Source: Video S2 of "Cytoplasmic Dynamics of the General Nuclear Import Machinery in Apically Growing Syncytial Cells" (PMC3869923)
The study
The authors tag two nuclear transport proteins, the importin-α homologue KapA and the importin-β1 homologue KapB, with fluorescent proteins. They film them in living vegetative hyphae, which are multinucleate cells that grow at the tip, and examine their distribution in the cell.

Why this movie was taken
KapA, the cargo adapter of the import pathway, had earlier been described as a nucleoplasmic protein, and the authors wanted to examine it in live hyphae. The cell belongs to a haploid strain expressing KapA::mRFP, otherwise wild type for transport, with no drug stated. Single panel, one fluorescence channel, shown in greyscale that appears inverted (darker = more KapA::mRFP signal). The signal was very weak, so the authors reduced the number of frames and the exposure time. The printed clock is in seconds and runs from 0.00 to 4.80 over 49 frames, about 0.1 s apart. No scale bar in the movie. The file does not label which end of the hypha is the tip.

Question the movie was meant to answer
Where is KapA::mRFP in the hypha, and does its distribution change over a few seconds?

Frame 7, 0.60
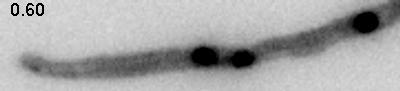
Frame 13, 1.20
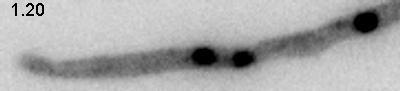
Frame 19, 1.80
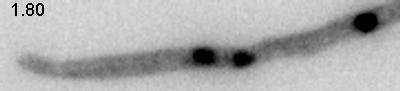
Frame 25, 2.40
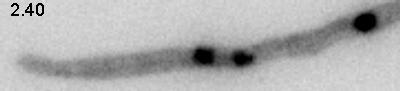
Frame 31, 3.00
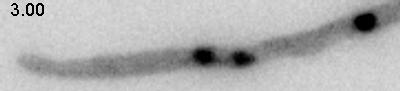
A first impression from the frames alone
A minority of KapA moves as compact patches in both directions through a diffuse pool. The frame-by-frame notes record faint KapA::mRFP patches running away from the end (about 0.1-0.7 s and again from 1.4 s) and toward it (about 1.8-3.5 s), at a little over one hyphal width per second, while the nuclei stay in place. A soluble import adapter should spread out, and cytoplasmic flow cannot carry patches both ways in one stretch. The inference is motor transport of KapA on a carrier. The background describes KapA only as a nucleoplasmic import adapter, so this cytoplasmic behaviour is unexplained. The contrast is low and the patches are hard to see in the contact sheets alone. The study's reported dependence on kinesin-3 UncA makes an early-endosome type carrier plausible, but the movie shows neither carrier nor motor.

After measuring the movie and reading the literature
Import protein patches travel both ways in hypha
In one fungal cell, faint clumps of a nuclear import protein run both toward and away from the growing tip at 3-4 micrometres per second, as the paper that made the movie already reports.

Three gaps come first. The movie has only two strong tracks in one cell, no free-mRFP or untagged control could be tested, and the kinesin-3 deletion movie is not perfectly clean.

KapA is the adapter that picks up nuclear import cargo and was thought of as nucleoplasmic. Here most signal sits in three nuclei and a smooth cytoplasmic pool, but some of it travels as compact patches.

A straightened, bleach-corrected kymograph shows two crossing tracks between the free end and the nuclear pair. One runs away from the end from frame 15 to 24 and one runs toward it from frame 20 to 35. With the 45 um printed in Fig. 3, speeds are about 3.5 and 3.8 um/s. They score 8.6 and 10.7, above all 200 frame shuffles and all 150 surrogates with matched memory. A background strip gave nothing. Patches are about 13% above their surroundings. Tracks beyond the nuclear pair are borderline. The reader's first run, at 0.1-0.7 s, failed, and 'minority' cannot be measured.

Opposed runs with nuclei in place argue against flow, drift and diffusion (inference). In the diploid movie KapA shows a marginal run toward the tip but no significant run the other way; KapB in S1 is significant one way only. In S5, with kinesin-3 UncA deleted, the apical section has no fast track, and planted tracks of 6% contrast were found 12 of 12 times. However, two distal sections each gave a marginal fast hit. S6 also has one directed run. The deletion therefore reduces movement in the apical part; I cannot confirm that it stops it everywhere.

The finding is in the source paper. Its abstract states bidirectional KapA and KapB patches, Fig. 3 plots this very cell, and the text gives 3.16 and 3.22 um/s from ten patches each way. The motor conclusion comes from the authors' benomyl, dynein, dynactin and uncA experiments, not from this movie. The carrier is open: only a minor pool of KapB moves with RabA endosomes, KapA was not tested against them, and the authors raise KapA-dynactin binding instead.

The nearest other results opened are fungal early endosomes with hitchhiking cargo (PMC4148197) and dynein-borne importin signals in axons (PMC2718615). Nothing biological is new here; only the statistics are added. The observation is real, the motor reading is sound but rests on the paper, and interest is low because it is the paper's headline result.

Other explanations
1) Noise or compression pattern (under 1%): 0 of 200 shuffles and 0 of 150 correlated surrogates reach either track; background strip empty. 2) Stage drift or bulk streaming (about 1%): against it, two opposed tracks and nuclei in place. 3) Moving organelles displacing the diffuse pool (about 3%): for it, pale diagonals exceed chance (-7.6 against -5.2); against it, the dark tracks are narrow and positive, and detrending makes pale flanks. 4) Tag-made aggregates or red autofluorescent vesicles carried by motors (about 5%; motors would still move them): for it, no free-mRFP or untagged motility control found, and tagged colonies look altered; against it, HA-tagged KapA also fractionates with membranes, and KapB::GFP behaves alike.

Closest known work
PMC3869923 (source, opened): same cell, tracks, direction, speed and motor conclusion. What I add is only shuffle statistics and a contrast estimate. PMC4148197 (opened, passages): review of early endosomes moving both ways by kinesin-3 and dynein in filamentous fungi, with Rrm4 hitchhiking; same logic, different cargo. PMC2718615 (opened, passages): dynein carries importin-mediated signals retrogradely in injured axons; same protein family, one direction, neurons and simulation. PMC9882315 (abstract only): Woronin bodies hitchhike both ways on early endosomes in A. nidulans.

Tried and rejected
First control script failed on axis finding; rewritten. The first S5 scan gave edge hits at 2 px/frame (7.3 and 7.5 vs 7.0), below the roughly 8 px/frame expected, so it was rerun at 5-11 px/frame with planted tracks and by section. The early 0.1-0.7 s run failed. Late away track (frames 39-45) scored 5.0, under the whole-movie limit of 6.2. S3 away run not significant (5.3 vs 6.0). Mobile fraction not estimated.

